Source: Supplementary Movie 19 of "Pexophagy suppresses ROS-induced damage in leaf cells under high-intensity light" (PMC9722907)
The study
The authors examine how Arabidopsis leaf cells deal with peroxisomes under strong light, comparing wild type with autophagy-deficient mutants such as atg7.

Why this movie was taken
It belongs to a set of time-lapse recordings of vacuoles isolated from plants treated with high-intensity LED light (1000 μmol m−2 s−1, blue and red) for 5 h. The vacuoles are outside the cell. Magenta is RFP-PTS1, a peroxisome marker; green is Venus-VAM3, a vacuolar membrane marker. Imaging is by confocal microscopy. The set includes wild type and atg7; the text available does not say which genotype this file shows. The first and last frames differ in vacuole size and arrangement, so the file may join more than one recording. The printed clock reads 00:00 at the start and 01:45 at the end, probably min:s, and might restart between recordings. White arrows are the authors' marks. A scale bar is drawn in the first frame; its length is not known.

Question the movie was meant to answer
Where are the peroxisomes relative to the vacuolar membrane, and does this relationship change with time?

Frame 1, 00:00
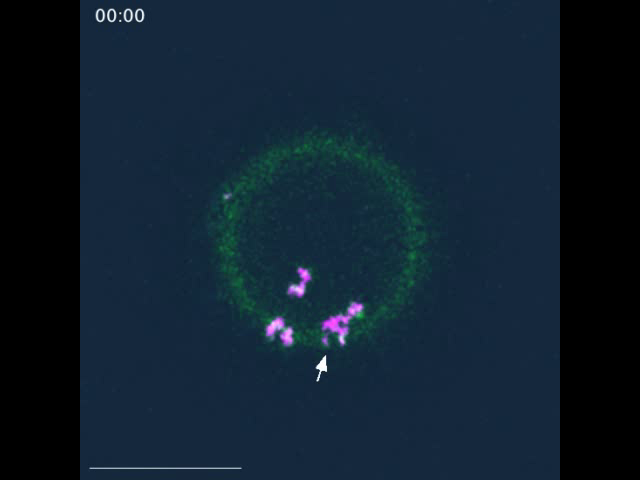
This is a vacuole released from a light-stressed Arabidopsis leaf cell, with peroxisomes still associated with it. Venus-VAM3, a SNARE of the vacuolar membrane, outlines the tonoplast, and RFP-PTS1 marks peroxisomes because its targeting signal brings it into their matrix. In leaves, peroxisomes handle photorespiration and detoxify the hydrogen peroxide it produces. Strong light raises that load, and damaged peroxisomes can be delivered to the vacuole for digestion by pexophagy. ATG7 is needed to attach ATG8 to lipid, so atg7 mutants are blocked in this step of autophagy. The genotype here is unknown. The recording asks whether peroxisomes sit outside the tonoplast, are held on it or move freely inside.

The vacuole is now intact and round, with a continuous tonoplast. Its peroxisomes are clumped rather than scattered: two irregular clusters lie on one stretch of membrane, and the arrowed one extends from the tonoplast toward the lumen. A third clump overlies the lumen, but one optical section cannot separate a body inside from one pressed against membrane above or below. The clusters at the rim have stayed with the vacuole through isolation, suggesting attachment or uptake. Pale patches, where the markers may overlap, could mean closely apposed tonoplast, or simply blur. Mobility should help distinguish these options.

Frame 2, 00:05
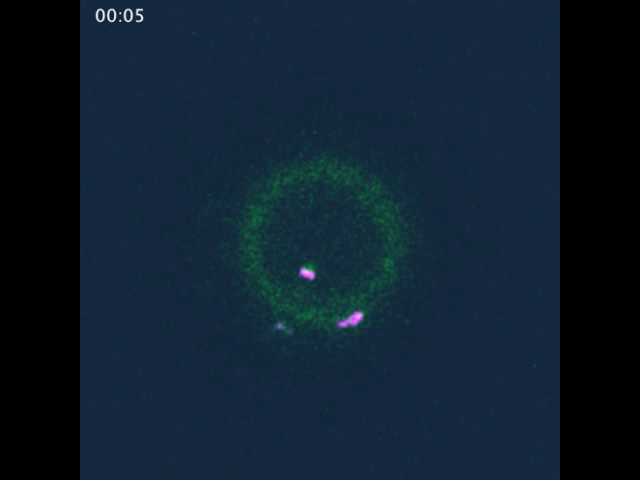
The vacuole is probably unchanged, with the section now cutting it nearer one pole. Its tonoplast profile is about a quarter narrower and its VAM3 rim broader, as expected where membrane slopes through the focal plane. Real shrinkage would cost more than half the volume in about five seconds, and should have pulled attached peroxisomes inward. Instead the clusters keep nearly the same positions, so their smaller RFP-PTS1 profiles probably reflect parts left out of focus, not digestion.

This level adds something about sidedness. What remains of the arrowed cluster lies along the outer edge of the tonoplast, and the faint remnant of its neighbour lies just outside it. That weakens my reading of the arrowed cluster as extending into the lumen and favours attachment to the cytosolic face, though blur leaves this open. The third clump stays within the profile beside a small VAM3-positive patch, perhaps tonoplast folded around or against it. None of the three visibly drifts freely.

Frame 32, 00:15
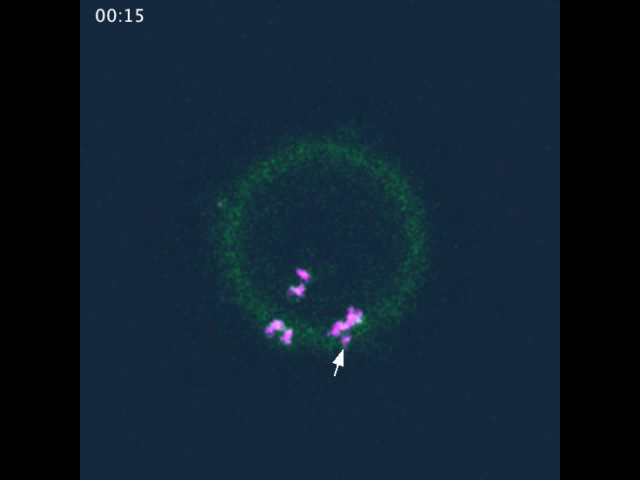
The peroxisomes stay held in place while the focal plane probably moves back toward the vacuole's widest level. The tonoplast profile widens in two steps to roughly its starting size, and RFP-PTS1 clusters that had faded reappear at nearly the same sites. This argues that the earlier loss was not digestion, and real swelling should have carried membrane-bound peroxisomes outward.

The arrowed cluster now straddles the tonoplast: most of it lies along the inner edge, and one small peroxisome sits at the outer edge by the arrow. My preference for the cytosolic face was therefore premature; a cluster held in a tonoplast fold, or partly engulfed, fits as well, though blur along the optical axis could also mix the two sides.

The third clump now resolves into two bodies well within the profile. Peroxisomes pressed on the polar membrane should fade as the section deepens, so this mildly favours a position inside the vacuole or in a deep invagination. They stay close together without drifting away, so tethering or crowding probably limits them.

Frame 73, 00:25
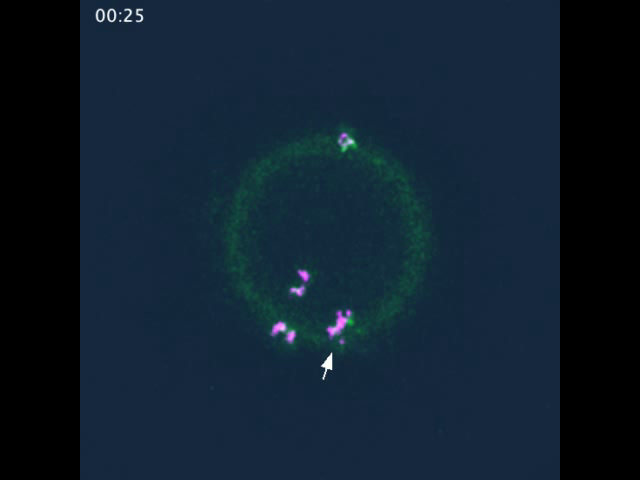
The vacuole still holds its peroxisomes in place, and the opposite side of its tonoplast now shows one closely associated with membrane. An RFP-PTS1 body there, faint at 00:20, is now bright and ring-like, with VAM3 patches around it. It brightened in place while a faint spot elsewhere on the rim disappeared, so a changed focal plane is likelier than new docking. The VAM3 patches could be tonoplast folding around a peroxisome, as in microautophagy, or membrane debris stuck to it; no engulfment is visible.

The arrowed cluster also gains a concentrated VAM3 patch on one flank, supporting a local fold. Its small outer peroxisome now looks separate, either detached or with its link out of focus.

The inner pair keeps its spacing despite the apparent focus change, modestly strengthening an internal or invaginated position. Freely suspended bodies should jiggle more in watery sap, so tethering still seems likely.

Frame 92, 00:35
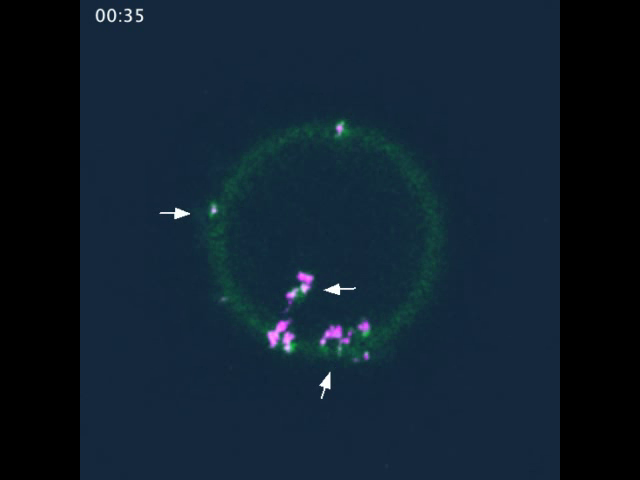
The peroxisomes inside the profile now appear linked to those on the tonoplast. A thin RFP-PTS1 trail runs from the inner group toward the neighbouring rim cluster, and VAM3 patches lie among the inner bodies. Probably these peroxisomes form a chain anchored at the rim and held in a tonoplast fold, which would explain their limited movement. A string of peroxisomes already inside would look similar, and no continuous fold is visible. They have grown brighter as the profile widened, further weakening attachment to the polar membrane.

The widening itself still looks mostly optical: a VAM3-coated body first seen just outside the tonoplast keeps its place while the rim comes out to meet it. The peroxisome opposite the clusters does shift outward with the rim, so slight swelling remains possible.

The bottom arrowed cluster resolves into several bodies on both sides of the membrane. With focus changing, this could be a different level of one aggregate rather than dispersal.

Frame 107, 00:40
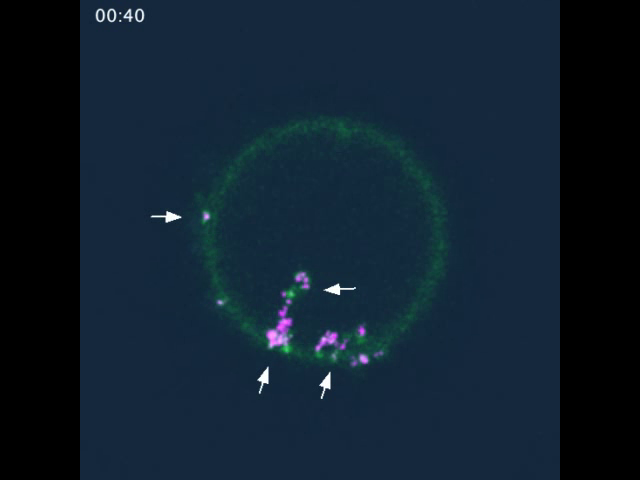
The peroxisome chain now joins the tonoplast more clearly: beads of RFP-PTS1 run almost continuously from the rim cluster to the inner group. The tonoplast profile is slightly wider and its VAM3 rim thinner, as expected if the section nears the equator, where membrane stands steeply and sidedness is easier to judge. Here the chain projects well inside the outline, so attachment to polar membrane is now unlikely. VAM3 patches among the beads fit a tonoplast fold, but no continuous sheath separates this from peroxisomes strung together in the lumen.

The peroxisome opposite the clusters disappears, leaving a faint VAM3 thickening, while others brighten along the rim. All this happens in one step, more like a change of depth than release or digestion.

Where I thought a small outer peroxisome might have detached, a VAM3-associated body now lies within the rim, which has widened past that spot, so release is not supported. Other peroxisomes, a little further along, sit at the tonoplast's outer edge. Peroxisomes thus appear associated with the membrane at its outer edge and along an inward-reaching chain.

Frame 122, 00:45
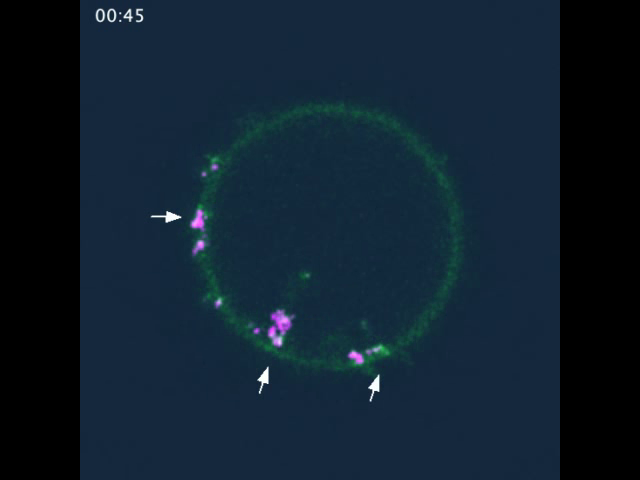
The peroxisomes still sit on and just inside the tonoplast, and this interval most likely shows them at another depth. The profile widens by a further 10% with a thinner VAM3 rim, so at 00:40 the section was not yet at the equator, and membrane still sloped beside the base of the chain. The chain's tip, however, lay only about 0.4 of the profile radius from the centre at 00:40, so if the vacuole is roughly spherical it was well clear of the tonoplast.

The chain's inner end loses its RFP-PTS1 signal, while its base remains a compact cluster against the inner edge of the tonoplast. At the chain's tip, and beside the neighbouring cluster, faint VAM3 spots persist where peroxisomes were. Membrane may therefore extend past them, as a fold around them would. A transmitted-light recording of what appears to be the same vacuole (Supplementary Movie 20) still shows material at the tip at this clock time, so loss from the optical section is likelier than digestion.

On one flank, several peroxisomes now stand out along the outer edge, probably still held on the cytosolic face. The transmitted-light recording already shows bodies on that flank, so they need not have arrived. Both sides of the tonoplast thus seem occupied, with no crossing visible.

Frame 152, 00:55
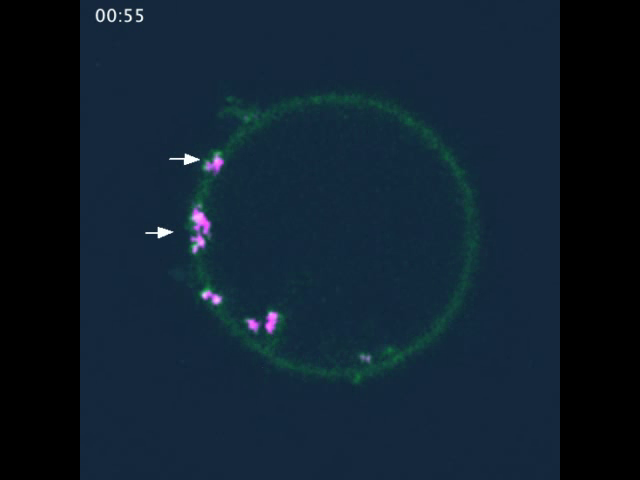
The peroxisomes stay clustered at the tonoplast, and new evidence shows that this membrane extends inward. At 00:50 a small VAM3 ring without RFP-PTS1 lies just inside the rim, probably an invagination or internal vesicle in cross-section, while a faint VAM3 strand joins the chain's base to the spot at its tip. This strengthens the fold idea, though open continuity with the cytosol is not shown.

By 00:55 the ring, strand and tip spot are gone and the profile is wider again, so the section has probably moved to another depth. Two peroxisome groups remain inside the outline, near the former base of the chain, with faint VAM3 between them and the rim, consistent with a membrane stalk.

Along the flank, clusters brighten in place rather than arriving. The larger one now spans the rim and reaches its inner edge, with some VAM3 outside it, so my earlier placement of these peroxisomes on the cytosolic face was too firm; partial enclosure by tonoplast is also possible. The second arrowed cluster, next to the chain, fades at the same step, yet transmitted light of apparently the same vacuole still shows its bodies (Supplementary Movie 20), so it has left the section rather than been digested.

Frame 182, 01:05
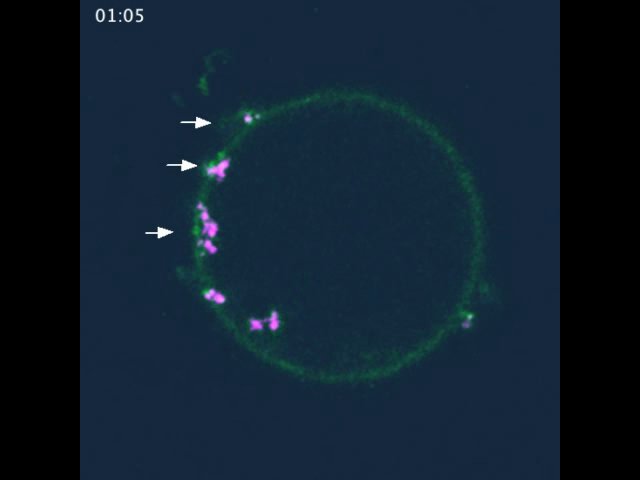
The large peroxisome cluster on the flank now lies mainly along the inner face of the tonoplast, with VAM3 patches on its outer side. At 01:00 it had barely changed; by 01:05 it appears as a beaded row set slightly inward, and the neighbouring cluster also points into the lumen. The vacuole's profile widens only a little, so the section is probably nearing the equator, where sidedness is more reliable. This weakens my placement of these peroxisomes on the cytosolic face and favours a luminal or invaginated position. No VAM3 layer is visible on their inner side, so enclosure in a tonoplast fold remains unproven.

Two small peroxisomes brighten at the rim near a wispy VAM3 strand outside the vacuole, and a faint one appears on the opposite side while the one lower down disappears, again suggesting changing depth. The deeper pair stays put, now joined by a thin RFP-PTS1 bridge, which supports restrained clumping over free drift.

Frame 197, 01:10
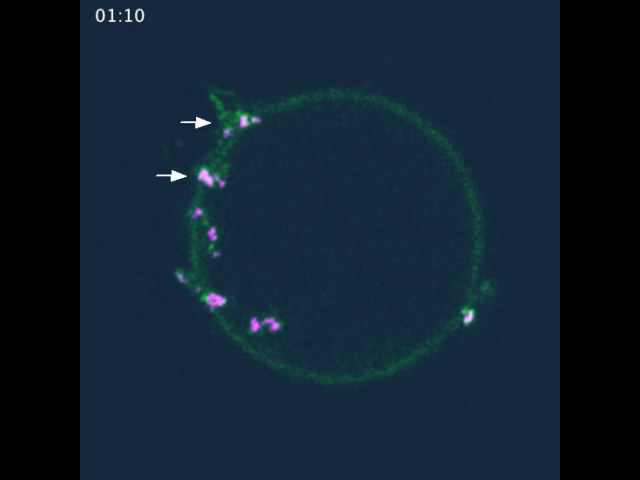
The tonoplast now appears folded on both sides of its outline, with peroxisomes along the folds. The large flank cluster gives way in one step to a few beads set inside the rim, interspersed with VAM3 spots and separated from the outer membrane by a narrow dark gap. This probably represents an inner sheet of tonoplast holding peroxisomes in a pocket, although vesicles beside luminal peroxisomes could look alike. At 01:05 I saw no VAM3 on the inner side; these spots partly supply it.

Between the two arrowed clusters, the tonoplast becomes broad and mesh-like, suggesting crumpled membrane. The outer VAM3 wisp now meets the rim where peroxisomes cluster, and another peroxisome appears on a VAM3 tail outside the vacuole, so some remain external.

The profile's width hardly changes, as expected for successive depths near the equator, so the lost RFP-PTS1 need not mean digestion. The inner pair stays put, its bridge now arched, again indicating restraint.

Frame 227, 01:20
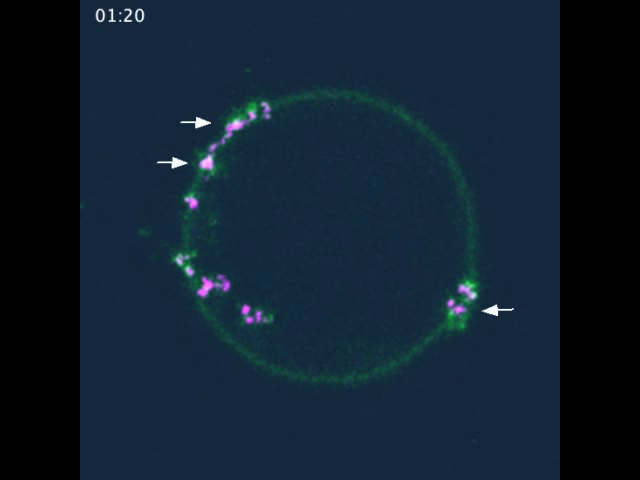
The tonoplast carries more peroxisomes than the earlier section showed, most of them now on the membrane itself rather than clearly to one side. At 01:15 little changes beyond the outer VAM3 wisp shortening and the pocket beads fading. At 01:20 a beaded RFP-PTS1 row joins the two arrowed clusters along the rim, where membrane had looked crumpled, with VAM3 brightest on its outer side. The single peroxisome opposite gives way to a newly arrowed cluster between VAM3 patches. About three-fifths of the RFP-PTS1 signal overlaps the rim and a third lies inside it. Profile width changes by only about 2% and all of this comes in one step. Transmitted light of apparently the same vacuole (Supplementary Movie 20) shows material at the opposite site by 01:05, so another depth is likelier than recruitment.

The pocket beads disappear, leaving only faint VAM3 haze, so the inner membrane sheet I proposed remains unconfirmed. The inner "pair" was too simple a description: it now shows several bodies and a small VAM3 ring at its deep end, perhaps a vesicle or a fold in cross-section. This group and the neighbouring rim clusters shift in a similar direction while the outline stays put, perhaps a slight roll of the vacuole, which fits anchoring but could also come from sectioning an oblique chain.

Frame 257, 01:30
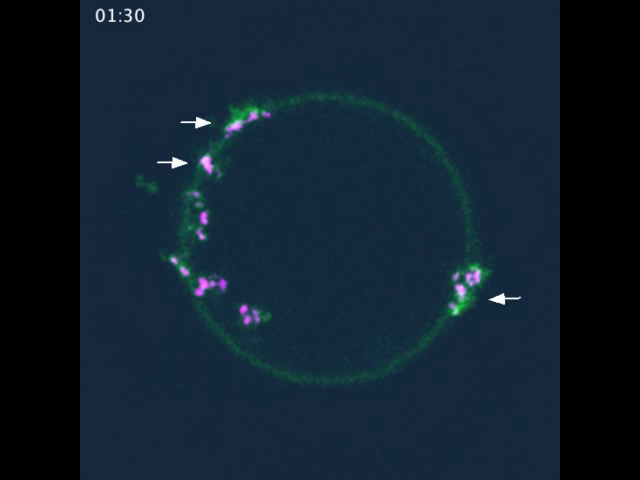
The tonoplast still holds the peroxisomes in clusters, several now with VAM3-rich membrane on their outer side. At the upper arrowed cluster, a thick VAM3 cap lies outward of peroxisomes along the inner edge. The opposite cluster adds a peroxisome within its lower VAM3 patch by 01:25, then shows a ring-like RFP-PTS1 group bordered by VAM3 that bulges outward by 01:30. Folded tonoplast partly wrapping peroxisomes would explain this, as would adhering membrane fragments; no closure or uptake is visible.

The pocket beads return just inside the flank rim, with faint VAM3 nearby, so their earlier disappearance was not digestion and the inner-fold idea regains some support. The rim shifts little, consistent with nearby depths. The opposite cluster moves slightly along the rim while the arrowed pair stays put, weakening my suggestion of a vacuole roll.

Outside, VAM3 fragments change position at each step, probably drifting, whereas the inner peroxisome group stays put, again suggesting restraint.

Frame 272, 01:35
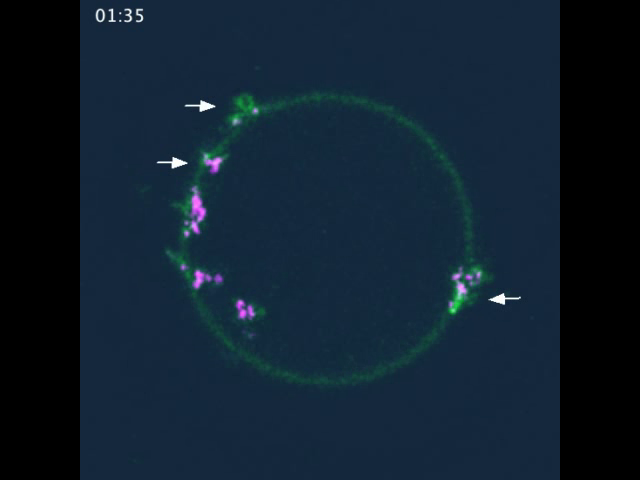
The tonoplast at the upper arrowed cluster now resolves into a small VAM3 ring protruding from the vacuole. Two small peroxisomes sit at its base, while its centre lacks RFP-PTS1. This is probably an outward bleb or an attached membrane vesicle, or a fold cut across, rather than tonoplast closed around a peroxisome. The thick cap in my last note was therefore not necessarily wrapping peroxisomes.

The flank peroxisomes reappear as a dense cluster along the inner edge, resembling the one lost at 01:10. Its return argues against digestion then and suggests that the sparse beads were another level of the same aggregate. The rim beside it is thinner, with no clear inner sheet, so the pocket idea loses support. The lower arrowed cluster still has VAM3 at its outer edge and flanks, which could be a shallow fold.

The inner group and neighbouring rim cluster shift together slightly while the outline holds, consistent with a shared tether, though a changed depth could produce this too.

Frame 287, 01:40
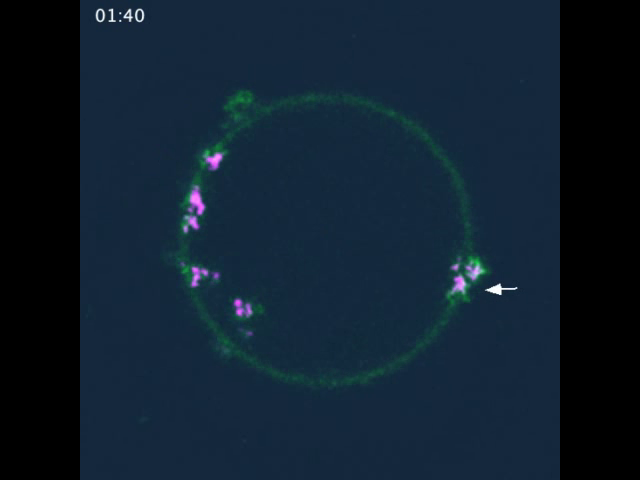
The vacuole still holds its peroxisomes in the same main clusters, most along the tonoplast's inner edge, so their relationship to the membrane is largely unchanged. At the uppermost cluster, however, both small peroxisomes vanish in one step while the protruding VAM3 membrane remains as an irregular mesh. A nearby depth is the likeliest cause, and the lost ring shape makes crumpled or clustered membrane as plausible as the single bleb or vesicle I proposed.

On the opposite side, the outer peroxisomes look more compact and overlap with VAM3, with bright membrane around them, while the VAM3 patch below them shrinks. A cupping fold of tonoplast would fit, but blurred neighbouring membrane could too, and no sealed compartment is visible.

The external VAM3 wisps fade, whereas the flank cluster persists and the inner group keeps its spacing. Peroxisomes thus appear more firmly held than the loose membrane outside, although their tether remains unseen.

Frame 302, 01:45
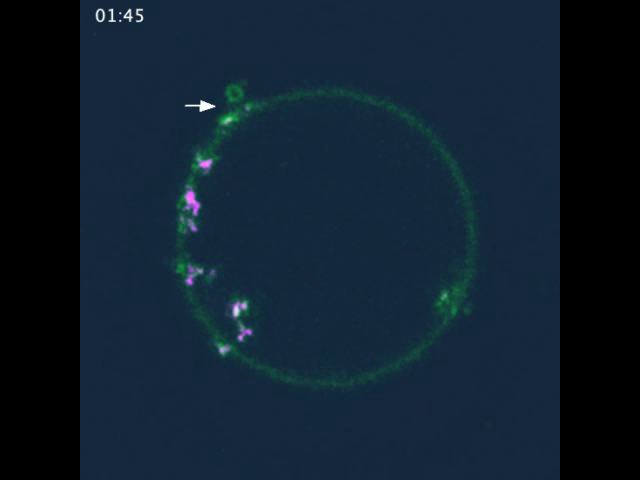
The tonoplast still holds the peroxisomes in clusters, and the inner group now overlaps more clearly with vacuolar membrane. Its upper member shows VAM3 together with RFP-PTS1, a faint VAM3-containing link reaches the brighter lower body, and a peroxisome appears on the nearby rim. Membrane therefore probably accompanies peroxisomes into the interior, in a fold or as internal membrane, though no sealed envelope is visible.

At the uppermost arrow, a separate, RFP-free VAM3 ring reappears outside the vacuole, so an attached vesicle or bleb again fits better than crumpled membrane. Small peroxisomes lie in VAM3-rich rim beneath it.

The opposite cluster loses nearly all its RFP-PTS1 in one step but keeps a VAM3 meshwork, probably a depth change rather than digestion. Flank clusters move outward with the slightly wider outline, as attached peroxisomes would during slight swelling, though another depth could look similar. Membrane association persists throughout, but progressive uptake is not demonstrated.

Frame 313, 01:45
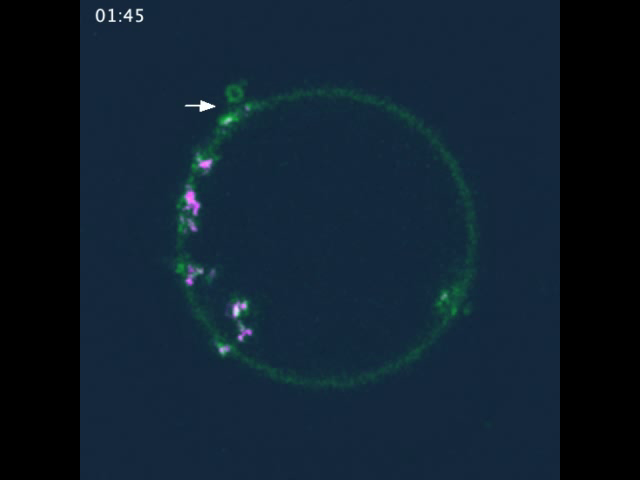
The vacuole and its peroxisomes show no visible change here: the tonoplast outline, every RFP-PTS1 cluster and the RFP-free VAM3 ring outside all match the previous view. The clock also stays at 01:45, so this is probably the same recorded moment held on screen. The match therefore adds no evidence that peroxisomes are tethered, since even freely moving bodies would look still.

Peroxisomes remain clustered along the tonoplast's inner edge, with the inner group next to VAM3-positive membrane. Whether they lie in tonoplast folds or fully inside the lumen remains unresolved, and the unknown genotype prevents any link to ATG7.

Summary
Peroxisomes from a light-stressed leaf cell remain clustered on or just inside the tonoplast of an isolated vacuole. In leaves, damaged peroxisomes can be digested in the vacuole by autophagy. At 00:00, two RFP-PTS1 clusters lie at the VAM3 rim and a third lies within the outline. Around 00:35–00:40, beads link this inner group to the rim, suggesting an inward-reaching chain. At 01:05, and again at 01:35–01:45, flank clusters lie mainly along the inner edge. At 01:20–01:30, VAM3-rich membrane borders several clusters, and at 01:45 it overlaps the inner group.

The profile widens about 1.5-fold while its rim thins to less than half, because the section moves deeper through one vacuole. A transmitted-light recording of what appears to be the same vacuole (Supplementary Movie 20) shows the flank clusters already in place, out of focus, at 00:00. This argues against large swelling, a join between recordings or new docking. It also shows material at the chain's tip after its RFP leaves the section, so fading is not evidence of digestion. The inner group I followed late in the movie is therefore another part of the aggregate, nearer the chain's base, not the first group moving toward the flank. Clusters hold position, but tethering is not proven.

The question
The movie answers where better than when. Peroxisomes mostly associate with the tonoplast: inside its rim at 01:05, largely on the membrane at 01:20, and inside again at 01:45. A few appear outside or straddling the rim, as at 00:35. The inner bodies lie roughly a quarter of the vacuole's radius beneath the tonoplast, if it is near spherical, with VAM3 among them at 00:35 and 01:45. This favours a tonoplast fold or internal membrane over naked peroxisomes free in sap. No sealed envelope is visible.

Association persists for 1 min 45 s. Most apparent changes come from the moving section; docking, uptake and digestion are not seen. The sap shows no RFP above its surroundings, so no bulk release of the peroxisome marker is detected. The genotype is not stated. Peroxisomes aggregate in leaves of atg2, atg7 and atg18a mutants (PMC3986517), so clumping would fit atg7 but does not identify it.

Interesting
First, VAM3 is brighter beside many peroxisome clusters than along bare tonoplast, notably at 01:30. This could be folded membrane or local SNARE enrichment. In intact plants, bulbs of layered tonoplast look brighter, may hold organelles, and might be promoted by fluorescent tags that dimerize (PMC4411111). I am confident of the patches, not their cause. A non-dimerizing tag, a second tonoplast marker and correlative electron microscopy would separate these.

Second, peroxisomes crowd at a few sites, and a chain runs inward (00:40). They may share a tether or a membrane pocket, or may have clumped during isolation. Supplementary Movie 17, apparently of intact cells, shows peroxisomes within a VAM3-rich bulb, so a pocket could form before isolation. Fast calibrated z-stacks would trace the chain, and a membrane-impermeant quencher could show whether pockets open outward.

Third, an RFP-free VAM3 ring protrudes at 01:35 and lies outside at 01:45. It could be a tonoplast bleb, an attached vesicle or isolation damage. I am moderately sure it is a vesicle-like membrane, unsure of its attachment. Three-dimensional imaging and vacuoles from unstressed leaves would help.

